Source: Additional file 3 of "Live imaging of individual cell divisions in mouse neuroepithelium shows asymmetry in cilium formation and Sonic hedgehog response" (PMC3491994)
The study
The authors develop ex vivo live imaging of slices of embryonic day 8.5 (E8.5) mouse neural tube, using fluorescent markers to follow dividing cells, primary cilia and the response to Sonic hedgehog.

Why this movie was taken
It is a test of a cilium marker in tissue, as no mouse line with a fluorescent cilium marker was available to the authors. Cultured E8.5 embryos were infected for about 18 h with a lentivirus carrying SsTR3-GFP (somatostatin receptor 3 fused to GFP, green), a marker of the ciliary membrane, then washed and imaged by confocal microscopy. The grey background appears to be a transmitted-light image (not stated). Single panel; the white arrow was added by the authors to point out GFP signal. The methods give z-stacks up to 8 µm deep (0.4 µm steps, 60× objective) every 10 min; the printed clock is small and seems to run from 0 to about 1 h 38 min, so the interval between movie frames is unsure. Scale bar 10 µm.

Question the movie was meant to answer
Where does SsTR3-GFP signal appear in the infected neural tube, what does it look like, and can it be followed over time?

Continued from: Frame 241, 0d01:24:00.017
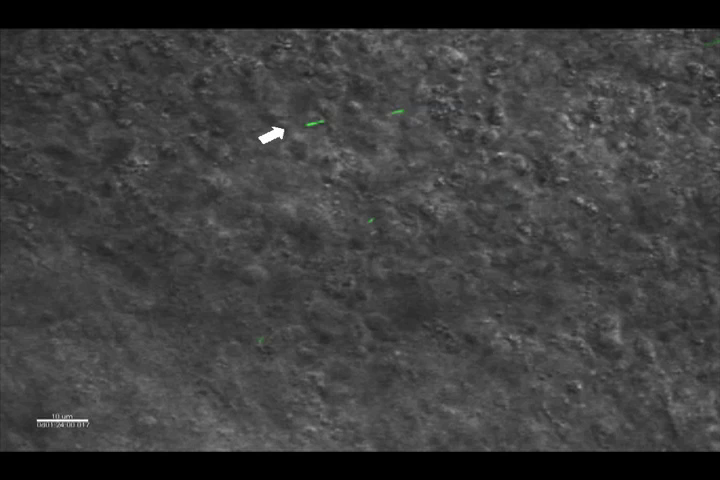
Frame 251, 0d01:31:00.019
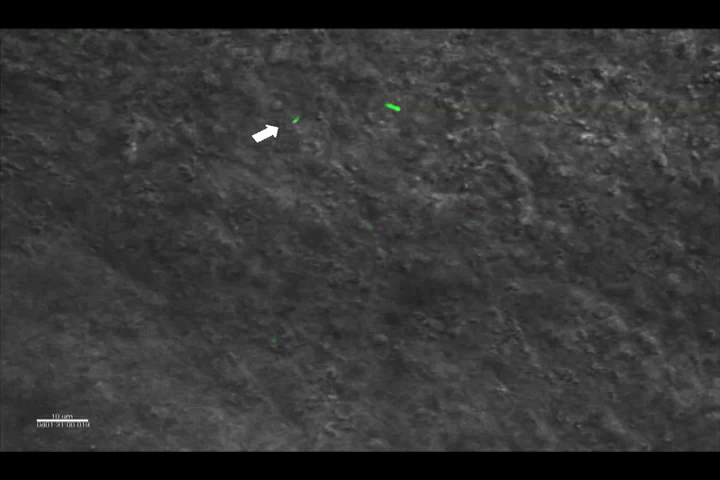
The two upper candidate cilia reorient separately while the neuroepithelium strains unevenly around them. The arrowed SsTR3-GFP structure, if the same one, shifts about 3–4 µm, mostly sideways, turns by roughly 20° and shortens from nearly 4 to about 1.5 µm. The rod to its right moves only a little over 1 µm, turns by roughly 25–30° in the apparent opposite direction, and becomes much brighter and thicker at about 3 µm. One shaft tipping toward the optical axis while the other comes flatter into focus would explain both; receptor loss or gain, or true resorption, is less likely in seven minutes.

The dimmer end of the arrowed rod is gone, but the two parts were not seen to separate, so one bent cilium or two end to end remains unresolved. The small central signal is replaced by a fainter dot about 1.5 µm lower. The tissue there moves about 1.5 µm up and to the left, so this is more likely the faint dot that lay below it, carried along while its brighter companion left focus. The lower-left signal shrinks to a dot nearly 3 µm to the right, in step with the lower tissue. Opposite sliding of the upper and lower tissue, together with the changed texture, favours a shift in depth with local strain.

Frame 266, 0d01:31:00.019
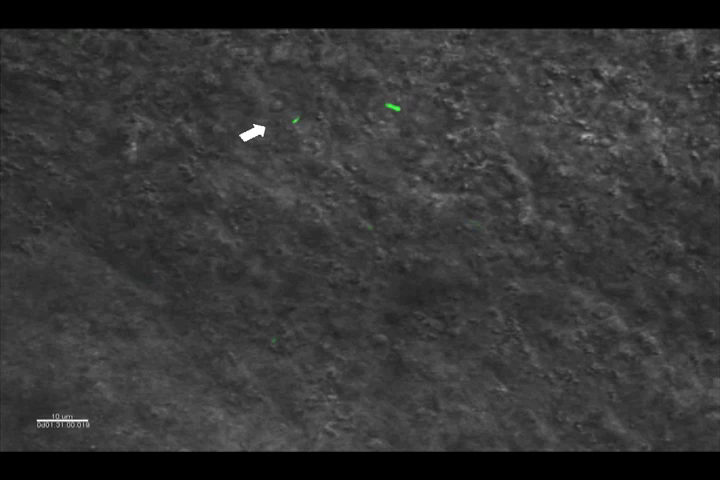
The neuroepithelium shows no new biology here, because the movie is still holding the time point recorded at 1 h 31 min. The short SsTR3-GFP structure of about 1.5 µm, the brighter 3 µm rod beside it and the weak lower signals keep their positions, angles and lengths, and the tissue texture is unchanged. The shortened candidate cilium therefore cannot yet be judged: tilt or defocus remains likelier than resorption, but only a new recording showing recovery or lasting loss would test that.

Only the authors' arrow moves, about 2.5 µm sideways, away from the brighter rod. It probably anticipates where they place the candidate next, but only loosely: over the whole of the last hold the arrow also moved about 2.5 µm, whereas the structure then shifted 3–4 µm. If the candidate does move that way, the two cilia would separate further unless the bright rod is carried along too, which would help distinguish local strain from shared drift.

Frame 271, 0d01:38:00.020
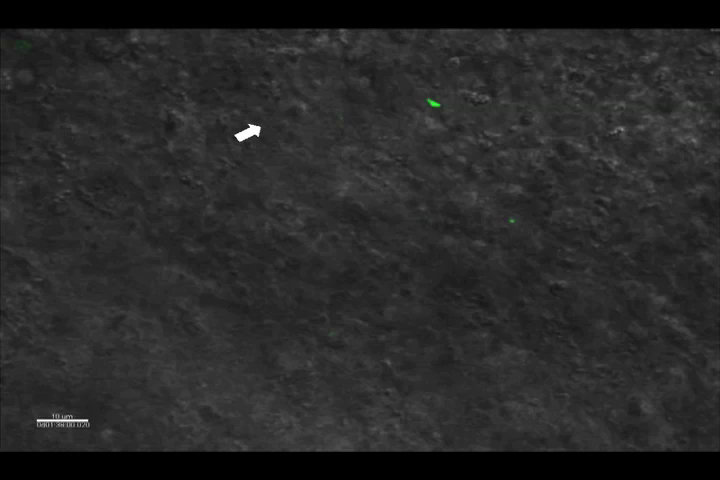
The neuroepithelium makes its largest recorded shift, carrying the marked cilia sideways, opposite to the arrow's last move. The tissue texture moves about 10–11 µm in its lower part and about 7 µm near the top, so this displacement is also uneven. The bright SsTR3-GFP rod moves nearly 8 µm and, if it is the same structure, the faint signal below and to its right moves about 7 µm while sharpening into a dot; a weak lower trace moves about 11 µm with its tissue. This shared direction means tissue or stage displacement, and the altered, dimmer transmitted-light texture suggests a depth change too.

The arrowed candidate is no longer clearly visible. A barely detectable trace lies about 9 µm along the same direction, so it was probably carried along and tipped or left focus; resorption remains untested. My guess that the arrow anticipated its next position was wrong here, as the arrow now marks no signal.

The bright rod shortens slightly to about 2.5 µm and becomes wedge-shaped, consistent with tilt, and its persistence argues against general bleaching. Haze returns at far upper left, possibly the structure previously carried out of view. The marker can therefore be detected for over an hour, but drift limits tracking of individual cilia.

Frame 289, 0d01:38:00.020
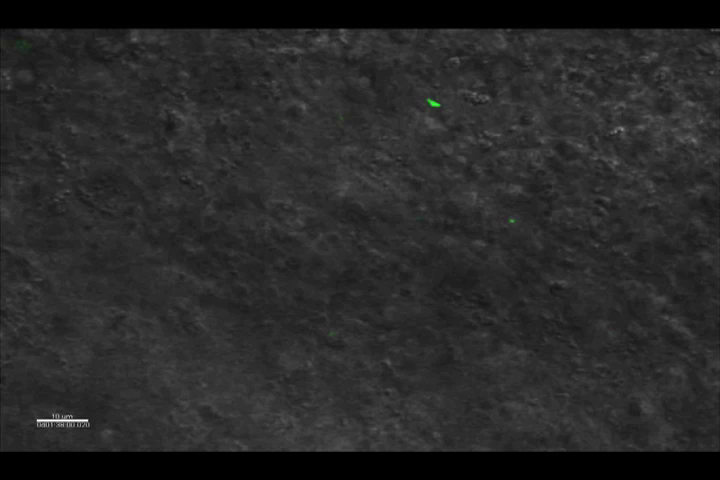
The neuroepithelium shows no new biology here, because the movie is still holding the time point recorded at 1 h 38 min. The wedge-shaped SsTR3-GFP rod of about 2.5 µm, the small dot below and to its right, and the upper-left haze keep their positions, and the tissue texture is essentially unchanged. Very faint traces, including one near the candidate's expected position and another lower in the tissue, look marginally clearer, but without a new recording this is probably video compression, not receptor returning to a cilium.

Only the authors' arrow disappears. They may no longer have been able to identify the candidate cilium, which fits its being tipped or carried out of focus, but removing an annotation is not evidence of resorption. The fate of that cilium stays open, while the surviving rod still shows a compact, cilium-like distribution of the marker.

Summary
Neural progenitors normally extend one primary cilium into the lumen, and its gated membrane concentrates signalling receptors. SsTR3-GFP exploits that trafficking: after about 18 h of lentivirus, only a few small, separate structures are marked, without visible cell outlines. At 0 min the arrowed candidate is a tapered rod of about 3 µm. The neuroepithelium then drifts, mostly by 2–8 µm between recorded times and by up to about 11 µm at the end, carrying most signals with it. It turns by a few degrees at 42–49 min, and from 56 to 77 min its lower and central parts slide differently by up to 4–5 µm per interval. The rods swing and sometimes curve, probably passively. Two neighbours turn in apparently opposite directions at 35 min. The arrowed rod shortens to about 1.5 µm at 42 min and recovers by 49 min, which favours tilt or refocusing over resorption. At 1 h 10 min tissue displacement suggests that the rod beside the arrow is the neighbour, and that the cilium marked before has faded to a dot. The structure then marked projects at nearly 4 µm at 1 h 24 min, shortens at 1 h 31 min and is no longer clear at 1 h 38 min. Visible signals fall from about eight at the start, and ten at 56 min, to three or four, but a remaining rod is as bright as any earlier one. This fits cilia leaving focus, not general receptor loss or bleaching. No cell division was evident.

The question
The movie answers partly. SsTR3-GFP appears as sparse rods, streaks and dots, mostly 1–4 µm long, scattered through the neural tube tissue. The 0, 28 and 56 min frames show this best. Their size, bending and lack of cell outlines suit primary cilia. In the authors' cultured-cell movie the same fusion also lines some cell edges, so the missing outlines here do suggest confinement. But no axoneme or basal body marker confirms this, and the apical surface, where neuroepithelial cells of E9.5 mice also carry many filopodia-like processes (PMC4756679), cannot be identified here. Signal can be imaged for 1 h 38 min. Following one structure is reasonably convincing to about 1 h; at 1 h 10 min the arrow probably passes to a neighbouring cilium, and that candidate is lost at 1 h 38 min. Tissue movement and focus limit measurement of true length or movement, and overexpressed SsTR3 can itself change cilium length and shape in some cases (PMC3700774).

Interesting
1. Adjacent rods about 4 µm apart reorient separately (28–35 min). Local fluid forces or individual apical membrane movements could turn each cilium. In mouse kidney, primary cilia marked with the same receptor are bent and swung by tubular flow (PMC3700774). Moderate confidence in the differing rotation, low in its cause. Test with a basal body and apical junction marker, faster 3D imaging, and actomyosin inhibition.

2. The arrowed rod has a bright shaft and dimmer end at 1 h 24 min, and is short at 1 h 31 min. This could be one bent cilium, two end to end or, less likely, a changing tip that is later shed. Low confidence. Test with ARL13B plus an axoneme marker, looking for released vesicles in deeper, faster stacks.

3. Two marked structures sit close together although labelling is sparse, and are carried together until at least 1 h 10 min. They might belong to sister progenitors from one infected cell, which could reveal differences in ciliary receptor content between sisters. Speculative: independent infection is equally possible. Test with a membrane marker and lineage tracing through division, comparing ciliary signal with inheritance of the older centriole.

